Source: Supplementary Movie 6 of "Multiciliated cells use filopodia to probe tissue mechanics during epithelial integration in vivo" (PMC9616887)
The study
The authors film multiciliated cell (MCC) precursors in living Xenopus laevis embryos as they move from the basal layer into the superficial layer of mucus-producing goblet cells, and ask how the incoming cell and the tissue interact mechanically. One protein studied is LSR (angulin-1), a known structural component of epithelial vertices, the points where several cells meet.

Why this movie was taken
It is the LSR overexpression test, the counterpart of LSR knockdown. The integrating MCC expresses LifeAct-RFP, an F-actin marker (shown green), and extra LSR-GFP (shown magenta), both from the MCC-specific α-tubulin promoter. Colours are pseudo-colours; goblet cells carry no separate label listed for this movie. Live confocal imaging, single panel; the exact projection is not stated. The printed clock runs from 0 to 64 min over 130 frames, so about 30 s per frame. Scale bar 5 µm.

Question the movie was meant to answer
When an MCC makes extra LSR, what do its F-actin and its shape do over time, and where is the LSR?

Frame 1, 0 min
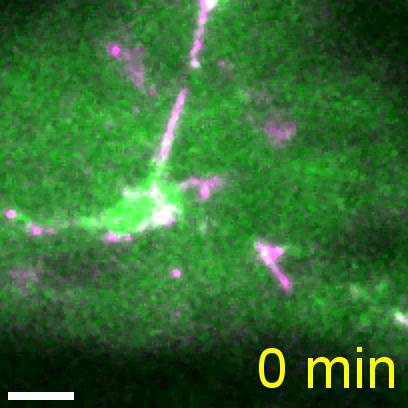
A multiciliated cell (MCC) precursor starts beneath the superficial goblet cells and has to force its way up between them. In Xenopus skin, MCCs are known to wedge in at vertices, extend actin-rich protrusions, and then expand an apical surface. They must do this without opening the barrier, so their own junctions have to engage those of their neighbours. LSR normally concentrates at vertices, where it helps recruit tricellulin to tricellular junctions. Extra LSR made only in the MCC tests whether the level of this vertex protein in the incoming cell affects its actin, its protrusions and its entry.

At 0 min the MCC appears to be engaged with the goblet layer but not yet opened out. Its LifeAct-labelled F-actin is concentrated in a compact patch about 6 µm across, with thin extensions leaving it in two directions, probably along goblet–goblet borders, though those borders are unlabelled. The dimmer LifeAct around it is probably the larger cell body below. LSR-GFP coincides with actin at the patch's edge, but also runs along one extension and sits in separate spots and short segments. The excess protein is therefore not confined to a single vertex; whether the isolated pieces are protrusion tips, membrane contacts or vesicles cannot be told yet.

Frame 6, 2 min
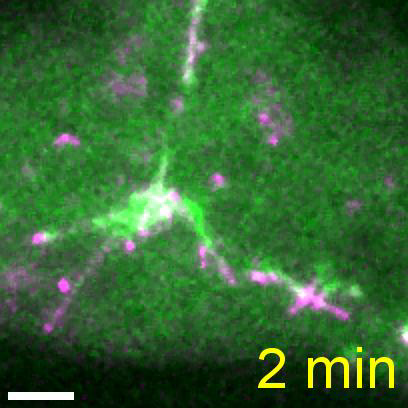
The MCC is probing rather than opening: it withdraws protrusions along one path and sends out others while its central actin patch stays about the same size. The LSR-rich upper extension, roughly 5 µm long, shortens to a stub within about 1.5 min, and a short, mainly LifeAct-labelled process then reappears there. Meanwhile a new arm, actin-rich at its base and LSR-rich distally, grows toward the separate cluster, and a thin LSR-bearing process reaches out on the opposite side. Such speeds fit filopodium-like actin assembly and disassembly, although movement out of the focal plane could contribute.

The separate cluster flares with F-actin at about 1 min, puts out several LSR-rich fingers, then narrows. At least some of the isolated LSR segments are therefore dynamic protrusions, probably joined to the cell body below the plane. LSR often marks their distal parts where LifeAct is weak, so the excess protein travels out on exploratory membrane. Whether it drives this activity cannot be judged without a control.

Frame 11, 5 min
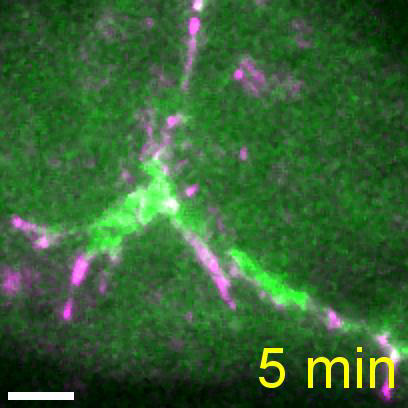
The MCC keeps its central actin patch about the same size while rebuilding its protrusions, and they increasingly align along a few paths. The star-shaped LSR cluster collapses within about 1 min into short segments strung toward another actin- and LSR-rich site, where LSR lines briefly branch. That site is probably another vertex, and the path between them probably a goblet–goblet border, so the cell seems to probe along existing junctions.

By 5 min an F-actin rod about 7 µm long appears on this path, from little signal one frame earlier, with LSR only along its edge and beyond its end. Rapid local actin assembly would explain this, though a protrusion rising into focus could too. Strong F-actin therefore need not carry concentrated LSR.

Above the patch, the short process retracts and is replaced by a fan of thin LSR-bearing ones. The lower arms stay LSR-rich and LifeAct-poor, as before. There is still no sign of apical opening.

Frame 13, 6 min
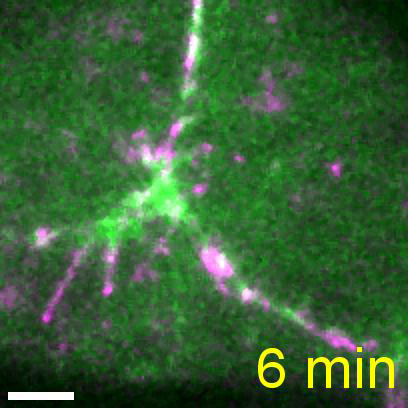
The MCC takes down strong F-actin in one place while building it in another, so its actin here is short-lived rather than a stable cable. The rod on the path toward the probable neighbouring vertex is gone within about 30 s. Broken LSR segments remain there, and by 6 min they form a nearly continuous thin process with only weak LifeAct. Rapid severing and depolymerisation could do this, or the rod may have left the focal plane; either way, LSR-bearing membrane still occupies the path.

The arm beside it withdraws its diverging tip, and its LSR gathers into a swelling about 2–3 µm long, now partly overlapping F-actin. Retracting membrane probably concentrates the protein there. Above, the central patch briefly pushes out an actin bud capped with LSR, which then collapses into LSR-rich stubs, while LifeAct strengthens along the LSR line farther up. One lower arm thins and its tip advances roughly 2 µm in the last 30 s. The patch itself has narrowed, so the cell is still probing, not expanding apically.

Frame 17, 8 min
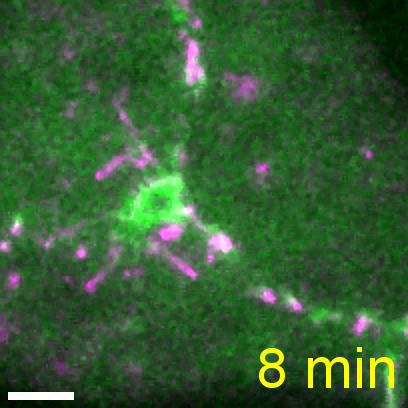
The MCC gathers its central F-actin into a compact ring while its LSR-rich protrusions keep turning over around it. The actin-rich arm that trailed to one side of the patch thins and disappears, and by 8 min LifeAct outlines a rim about 5 by 3.5 µm around a dimmer centre. This could be the cortex of a nascent apical face, but it could equally be an optical section through a thick protrusion. It is no larger than the earlier patch and closes only in the last 30 s, so it does not yet show apical expansion.

LSR is not spread around this ring: it touches one corner, facing the probable neighbouring vertex, and otherwise lies outside. Below the patch, LSR spots briefly mark an outward front, gather into a blob, and are followed by a new rod. The long lower arm retracts as LSR-rich processes about 3 µm long extend above. Along both longer paths the lines break into segments, so these contacts are probably not yet stable junctions.

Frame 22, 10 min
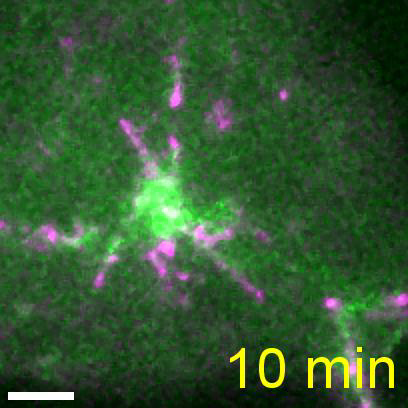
The MCC is remodelling its central actin rather than opening an apical face. LifeAct signal fills much of the ring's dim centre by 9 min, gaps return elsewhere, and by 10 min the patch is lumpy and still 4–5 µm across. This weakens the nascent apical cortex reading. LSR overlapping F-actin at the corner spreads along one edge, then persists as a spot within the patch.

Around it the cell prunes and rebuilds its protrusions. The upper fork extends both prongs, loses one by about 9.5 min, gathers LSR at its base, then resolves into a single process rooted on the patch. Toward the probable neighbouring vertex, LSR segments give way to a thin, LSR-tipped process about 7 µm long; F-actin appears in its shaft and fades within about 30 s.

That branched site now lies about 16 µm from the patch centre, compared with about 20 µm at 8 min, and a diffuse LSR cluster nearby is about 3 µm closer; the upper LSR segment shifts less. Protrusions may be pulling on neighbouring junctions, but drift of the patch itself or focus changes could also explain this without a goblet-cell label.

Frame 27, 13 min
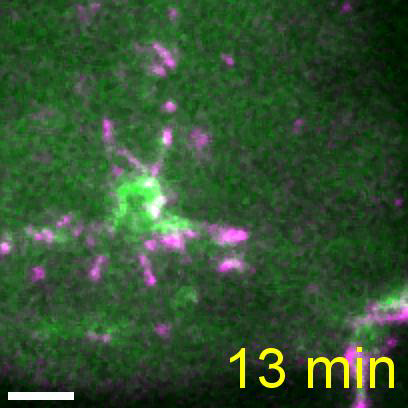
The MCC consolidates one path into a thick protrusion, then dismantles it, still without opening apically. At about 11 min LSR-bearing segments nearly bridge the patch to the probable neighbouring vertex. Within 30 s the far part is lost, while the near part thickens into an LSR-rich, LifeAct-poor arm about 6 µm long. F-actin flares briefly beside its tip near 12 min; the arm then breaks into LSR clumps. By 13 min an F-actin wedge sits at its base. Rapid retraction probably packs LSR-bearing membrane into these clumps.

As the far link disappears, the branched site shifts about 2 µm away, largely reversing its earlier approach. Recoil after lost tension is possible, but drift or focus change remains plausible, since the patch also shifts.

The upper-left process is steadier: it lengthens, persists about 2 min, then kinks. The two upper processes now converge on one patch corner. The patch fills, then hollows again without enlarging, so the ring looks like recurrent actin remodelling. Its LSR overlap is confined mainly to one side.

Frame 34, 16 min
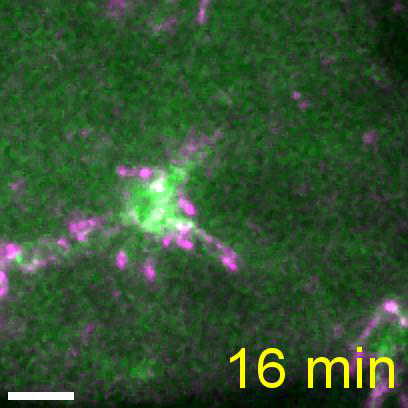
The MCC redistributes its protrusions while its central actin still fails to open into an apical face. Above the patch, LSR spots form a broken line reaching well away from the cell, but within about 1 min that line and the neighbouring prong collapse to stubs. An actin bud follows, and by 16 min a broader process with F-actin at its base and diffuse LSR farther out takes a new course.

On the opposite flank, LSR clumps give way to a slender process, briefly doubled, then shortened to a single LSR-tipped one about 5 µm long. Along the third path F-actin appears, then weakens while LSR clumps remain. These three arms would fit goblet borders meeting at a vertex. The ring's centre fills again, and the patch stays about 5 µm across.

The neighbouring branched site, about 19 µm from the patch centre, bends into two further limbs that carry both markers even when the path between is empty. Both markers are MCC-specific, so MCC protrusions must line it, either from this cell or from another. In a control movie of the same study with goblet borders labelled, one MCC marks two or three vertices at once, so a second cell is not required.

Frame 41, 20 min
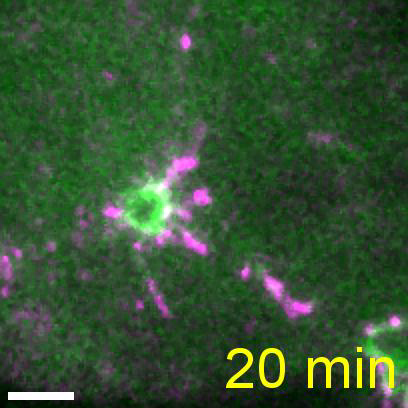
The MCC sends long protrusions along all three main paths, then loses most of their reach, while its central actin settles into a more persistent ring. Between 17 and 19 min, a beaded LSR line runs at least 13 µm upward, and another nearly bridges the roughly 19 µm from the patch centre to the branched site, the probable neighbouring vertex. F-actin brightens in distal stretches for about a minute, then fades while LSR beads remain, so actin assembly again looks transient. The line reaching the branched site fits one MCC probing two vertices along the border between them, though a second MCC cannot be excluded.

By 20 min both paths have broken into isolated pieces and the path on the opposite flank has dwindled. Retraction is likely, although a focus change could remove several arms together.

The ring has now kept a dim centre since about 17 min and looks rounder, at about 4 µm. This revives the nascent apical cortex reading, but without expansion. LSR gathers in clumps, mostly just outside one side, swelling near 19 min and then dispersing, rather than lining the ring evenly.

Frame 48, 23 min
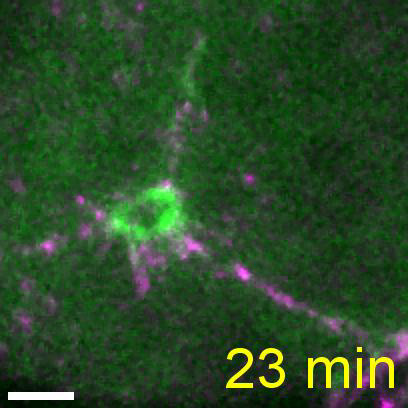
The MCC prunes short protrusions that point between the main paths and concentrates its reach along those paths, while its central actin ring persists. LSR-rich fingers that fan out on one flank at 22 min have broken into spots by 22.5 min. Meanwhile a thin upper process re-forms from F-actin and LSR pieces into a nearly straight line at least 14 µm long. F-actin also brightens briefly in the distal stretch of the opposite path, leaving LSR spots.

In the last 30 s several things change together: the remaining fingers fade, the upper line dims and kinks, LSR overlap with the ring weakens, and the ring goes from about 4.5 µm across to about 5.5 by 4 µm. Background and both markers also step down at that moment, LSR most, so the imaging settings or plane probably changed. The loss of LSR and the ring's new shape are therefore not safe evidence of retraction or expansion.

Despite this dimming, an LSR line becomes visible along almost the whole path to the branched site about 20 µm away. The cell therefore probably still contacts, or nearly contacts, the neighbouring vertex along the goblet border.

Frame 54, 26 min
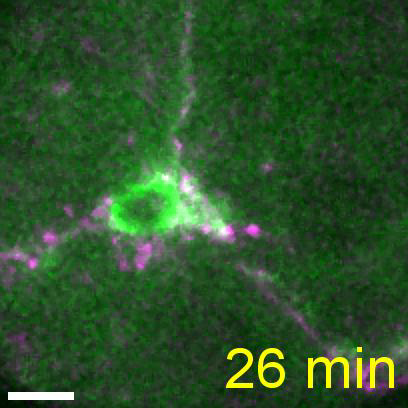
The MCC consolidates its central actin into an unbroken ring, then puts new actin into a broad protrusion beside it. The ring is patchy and angular at about 24 min; by 25 min it is thicker, smoother and oval, with a clear centre. A continuous apical cortex would fit, but the ring stays about 5–6 by 4–4.5 µm, so it is consolidating rather than expanding.

From about 25 min F-actin spreads from the ring's side, reaching roughly 4 µm by 26 min as a wedge between the upper path and the path to the branched site. The cell's total LifeAct signal more than doubles between 24 and 26 min, so this is new assembly as well as rearrangement. Here LSR and actin overlap strongly, with LSR spots along the outer edge and tip. The wedge probably reflects branched, sheet-like actin assembly, though a rising focus could contribute.

The upper process remains at least 13 µm long for about two minutes, its base meeting an LSR-rich ring corner. A thin LSR line runs in from the branched site, still about 19 µm away, and stops short of the wedge. The wedge grows toward this line, as if the cell were reinforcing its reach along that border, although the line's owner cannot be told.

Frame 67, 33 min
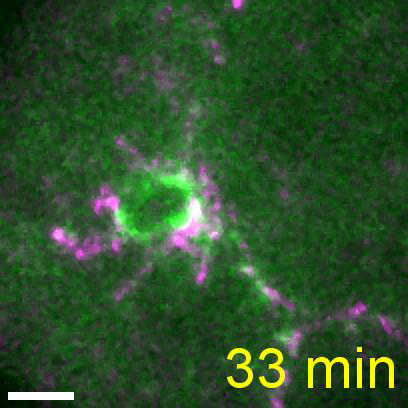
The MCC turns its broad protrusion into an actin–LSR hub facing the branched site, and that site moves closer. At about 27 min a continuous strand of F-actin and LSR runs from the condensing wedge all the way to the site. The wedge becomes a thick, LSR-rich club, which shortens by 28 min to a mass on the ring's corner. There LSR and F-actin overlap through 33 min, although a finger about 4 µm long grows from it near 31 min and retracts within about a minute. This may be where the MCC builds adhesion, but no junction marker shows that.

From 30 min the site resolves as a Y: F-actin sits at its centre and LSR marks two outward limbs. This is what a three-way goblet vertex lined by MCC protrusions would look like. Its distance from the ring centre falls from about 19 to 15 µm, a change that shared drift cannot produce. Pulling that shortens the border between the two vertices is plausible.

The ring has been about 6 by 4.5–5 µm since 30 min, despite distortion near 32 min; any expansion is modest. Short LSR fingers radiate around much of it from about 30 min as the long upper process breaks up, so reach becomes less path-bound.

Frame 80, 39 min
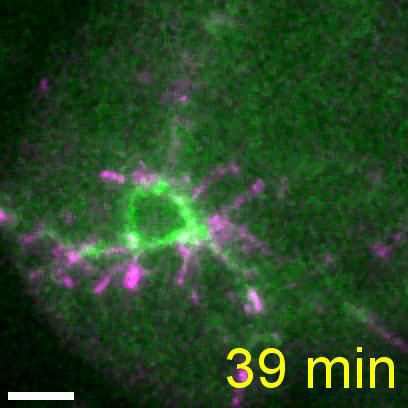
The MCC draws closer to the neighbouring branched site while remodelling its actin ring into a thin-walled triangle. The site lies about 15 µm from the ring centre at 33 min and about 12 µm at 36 min, when an F-actin and LSR strand again spans the whole gap. That strand then shortens to an LSR-capped arm ending 10–11 µm out, and the site's two outward limbs are seen only as separate lines. A border between two goblet vertices is probably being shortened by pulling, although neither the border nor tension is labelled.

LifeAct builds up along the ring side facing the site at about 35–37 min, and the ring rounds to roughly 5 µm by 38 min. Its wall then thins and three corners form within about a minute, pointing along the upper path, the opposite flank and the path to the site. An apical face seated where goblet cells meet would look like this.

The actin–LSR hub breaks up by about 35 min: LSR moves just outside the ring and splits into fingers, leaving small overlaps, clearest at the two lower corners. LSR-rich, LifeAct-poor fingers are especially plentiful around 36 min and keep turning over, many of them off the main paths.

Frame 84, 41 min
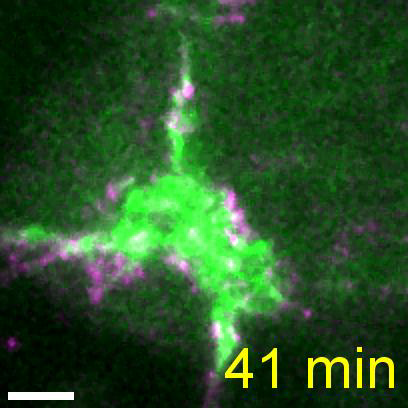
The MCC's actin changes abruptly: the small ring gives way to a broad F-actin-rich mass that spreads over the path to the neighbouring branched site. The change builds up modestly first. The triangle rounds off within about 30 s, so its corners were transient, and by 41 min the ring wall thickens around a shrinking centre. Actin gradually strengthens in the opposite-flank arm, while separate segments brighten along the path to the site.

Within the last 30 s F-actin covers about 13 by 10 µm and its total signal rises about 2.5-fold, to about four times its 40 min level. It reaches about where the branched site should now lie and tapers into a downward arm along what is probably one of that site's outer limbs. The upper process becomes actin-rich for about 10 µm. A burst of cortical assembly fits best; surrounding background does not change in either channel, so a focus shift alone is less likely. Calcium transients precede transient actin enrichment in emerging MCCs (PMC12274442), but calcium is not reported here.

LSR lies mostly along the mass's margins and arms, with some overlapping spots inside. The filled, irregular centre does not establish an expanding apical face.

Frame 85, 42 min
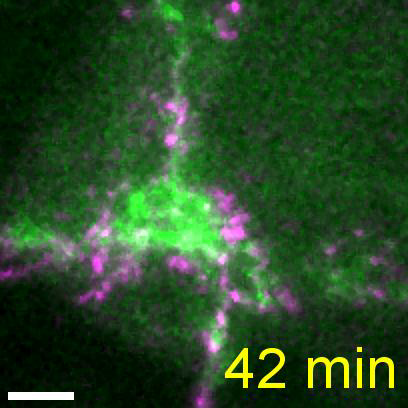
The MCC's F-actin surge collapses almost as quickly as it arose, so it was a pulse rather than the start of steady spreading. Total LifeAct signal halves within 30 s and draws back to a central mass about 8 by 5.5 µm, still larger than the earlier ring. The sheet over the path to the branched site is reduced to a thin, broken outline, and the downward arm, actin-filled a moment ago, becomes a string of LSR beads. The upper process and opposite-flank arm also lose F-actin near the cell.

LSR does not follow. It brightens slightly in the upper process and on the flank facing the site while LifeAct falls there, and dims only a little in the downward arm. Rapid actin disassembly explains this better than a focus shift, though the two proteins could sit at different depths. LSR-bearing membrane apparently outlasts its actin, and LSR gathers into larger clumps on the flank facing the site, just outside the mass.

The centre is now a coarse actin meshwork, not a hollow ring. In other work, an apical actin lattice generates the force for MCC insertion and apical expansion (PMC12274442), but whether this meshwork is apical is a guess.

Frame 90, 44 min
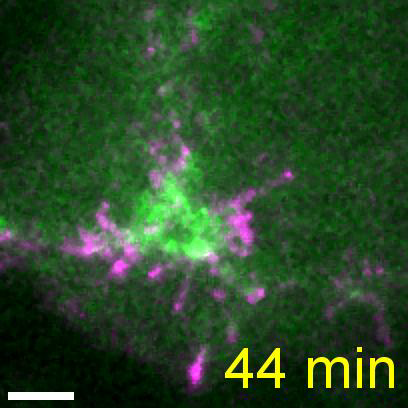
The MCC is withdrawing the arms from its actin pulse and condensing its central F-actin into a smaller, roughly triangular meshwork, about 7 by 6.5 µm. By 44 min LifeAct signal is close to its level before the pulse. A dim centre opens near 43 min, fills within a minute and partly returns, so the meshwork is remodelling without sustained expansion.

The upper process loses its thin actin shaft and ends as short, forked LSR stubs. The downward arm breaks near the cell first, leaving an LSR-rich rod 8–9 µm away. Just before 44 min the branched site reappears, now only about 8 µm from the meshwork's centre: an actin-bearing line runs sideways from it and the downward rod lies along its other limb. The sideways line largely disappears within 30 s, again fitting transient assembly. The rod is therefore probably MCC membrane on a goblet border leaving that vertex, not debris cut off at random.

LSR concentrates in clumps flanking the meshwork. From the clump facing the site, a beaded finger grows about 4 µm off the established paths, with little LifeAct. Strong overlap shifts from the opposite flank to the lower corner, so any vertex-like contact there remains tentative.

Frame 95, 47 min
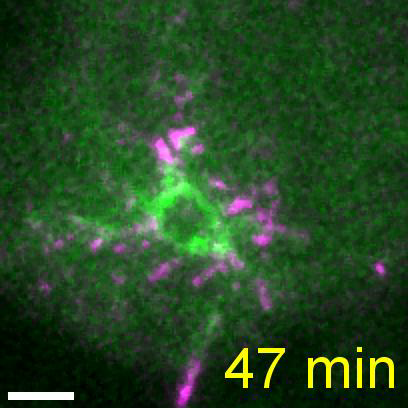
The MCC clears F-actin from its centre and rebuilds a cortical ring. A dim centre widens from about 45 min, and by 47 min a clear space about 3 µm across lies inside a thinner wall. Filaments are probably lost centrally while actin persists at the edge; because the ring is only about 5 µm wide overall, this is reorganisation rather than apical expansion. The medial meshwork was therefore transient, and if this is the apical face, it has not enlarged it.

Overlap of LSR and F-actin persists at the lower corner and on the opposite flank, which strengthens the case for vertex-like contacts there. At the upper corner, splayed LSR fingers condense into a V by about 46 min, then separate into two thick rods just beyond the actin. The flank clump facing the branched site breaks into short pieces, and its off-path finger retracts.

The downward piece becomes about 7 µm long and gains F-actin at its near end, pointing toward the lower corner. Renewed assembly along a goblet border that leaves the neighbouring vertex is plausible, though a gap remains and focus may contribute.

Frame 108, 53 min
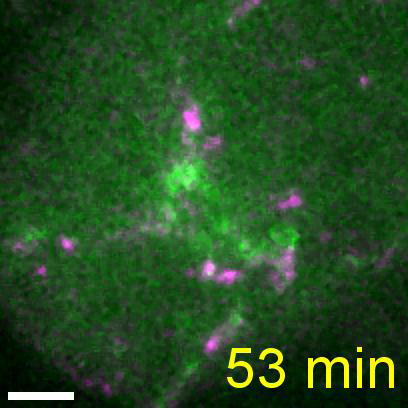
The MCC breaks up its cortical actin ring and moves F-actin into the corners and into an arm that closes the last gap to the neighbouring branched site. From about 48 min the lower corner extends an actin-bearing arm with LSR along it and at its tip; it kinks by 50 min and reaches roughly 7 µm by 51 min. Its bend lies near the near end of the downward piece, so the arm probably reaches the place where that site's limbs meet. The lower corner is therefore an active protrusion site, not a settled contact.

By 51 min F-actin sits mainly at three corners with weakened walls between them. The ring partly re-forms, then by 53 min only the upper corner stays bright, with faint patches leading to a small actin loop beside LSR at the arm's end. Cortical disassembly or stretching along this axis could explain this, though focus drift may contribute to the dimming.

Meanwhile most short LSR fingers off the main paths disappear and the LSR-positive area falls by nearly half, so the cell is now less protrusive. LSR condenses into clumps above and below the fading ring. The downward piece briefly gains F-actin and forks, but remains separate.

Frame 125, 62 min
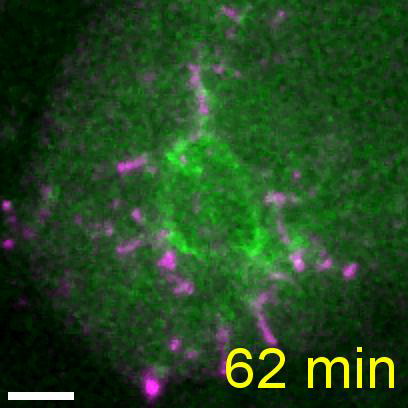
The MCC now encloses a clearly larger area within a new F-actin rim, the best evidence so far for apical expansion. By 55 min actin condenses into a hook at the upper corner, which becomes an arc along one flank by 56 min, with fainter wall segments opposite. This arc weakens around 58 min, then re-forms. By 62 min a nearly closed rim, about 9 by 8 µm, surrounds a dimmer centre and is strongest at three corners. The breakdown at 53 min therefore probably preceded rebuilding of a wider cortex rather than failed entry, although a shifting focal plane could exaggerate the growth.

The rim now stretches from the original upper corner to the region of the neighbouring branched site: from about 56 min the sideways and downward LSR paths leave close to its lower corner. The opening face thus probably spans the two vertices that had been drawn together.

Protrusions remain active. A beaded LSR line about 12 µm long, on the opposite flank, breaks up between 57 and 62 min, while the upper process repeatedly regains thin actin. LSR ends mainly as rods and clumps outside the rim, with little overlap at corners, so the enlarged cortex does not retain the excess protein evenly.

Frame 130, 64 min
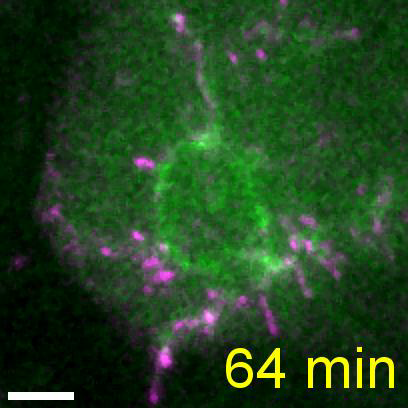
The MCC keeps its enlarged actin outline to the end of the movie, so the wider area at 62 min was not a single-frame pulse. The rim is now about 10 by 8.5 µm, rounder but thinner and broken in places, which fits slow apical expansion. Focus still cannot be excluded.

F-actin concentrates at the upper corner and at the lower corner on the side of the merged branched site. The latter pushes out briefly just after 62 min, weakens, then brightens again by 64 min, with LSR overlapping at its tip and LSR-rich fingers splaying beyond. The upper process curls, then extends to about 9 µm with little LifeAct. Below the cell, scattered LSR pieces align into a beaded path, probably along a goblet border.

Even as it widens, this LSR-overexpressing MCC remains highly protrusive, with LSR mainly outside its actin rim. Excess LSR may promote this activity or delay expansion, but that needs comparison with control cells.

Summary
An MCC entering the skin must wedge between goblet cells without breaking the barrier, then use its actin cortex to open an apical face. Here an MCC making extra LSR stays protrusive for 64 min. At 0–23 min it extends and retracts LSR-rich processes within tens of seconds to minutes, increasingly along three main paths, probably goblet borders, while its central F-actin alternates between a filled patch and a ring about 4–6 µm across. From about 26 min a neighbouring branched site, probably another goblet vertex, comes closer: about 19 µm from the ring centre at 26 min, 15 µm at 33, 12 µm at 36 and 8 µm at 44. Short LSR fingers radiate off the main paths, most at about 30–47 min. At 41 min F-actin surges about fourfold across 13 by 10 µm, halves within 30 s, and is near its earlier level by 44 min. The small ring rebuilds by 47 min and breaks up by 53 min. A wider rim, spanning toward the drawn-in site, assembles by 62 min and reaches about 10 by 8.5 µm at 64 min. This is probably late apical expansion, although focus changes could exaggerate it.

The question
The movie answers this partly. F-actin is restless: compact at 0 and 10 min, a ring at 26 min, a coarse meshwork after a pulse at 42 min, and a wide, faint rim at 64 min. The actin outline enlarges lastingly only near the end. LSR lies mainly along protrusions and in spots and clumps outside the central actin, overlapping F-actin transiently at corners and arm bases, strongly in the 26 min wedge. Both markers step down together at 23 min, so intensities before and after should not be compared. The off-path fingers fit ectopic filopodia caused by extra LSR. In a control movie of similar length with goblet borders labelled, MCC F-actin stays mostly at vertices and along borders, but that movie lacks LSR-GFP in the MCC and would miss LifeAct-poor fingers. This movie alone cannot show that extra LSR causes the protrusions, delays expansion or sits at true vertices.

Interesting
The branched site nears the MCC as actin–LSR strands connect them at 27 and 36 min. The MCC may pull two goblet vertices together before opening; other work reports that MCCs remodel junctions into high-order vertices and anchor there (PMC12274442). In the labelled control, one goblet border beside an MCC shortens from about 10 to 4.5 µm in 67 min. I am fairly sure of the approach, less of the pulling, and a second MCC is not excluded. Label goblet junctions, ablate the strand or the border, and compare recoil.

The central actin surges within 30 s, while the background does not change. Calcium transients precede transient apical actin enrichment and area increase in emerging MCCs (PMC12274442), and in mammalian cells a calcium-driven actin reset peaks within 1 min and reverses within 5 min (PMC5140269). A similar trigger is a guess here; a RhoA pulse is another. Image calcium and RhoA reporters with LifeAct in fast z-stacks, and block PLC or formins.

LSR outlasts F-actin in protrusions: at 41–42 min LifeAct falls in the upper process while LSR rises slightly. LSR membrane may adhere to goblet borders after actin disassembles, which could also explain isolated LSR pieces, though processes connected out of focus remain possible. Add a membrane label, photoconvert LSR in one MCC, and compare adhesion-defective LSR or a neutral membrane protein.

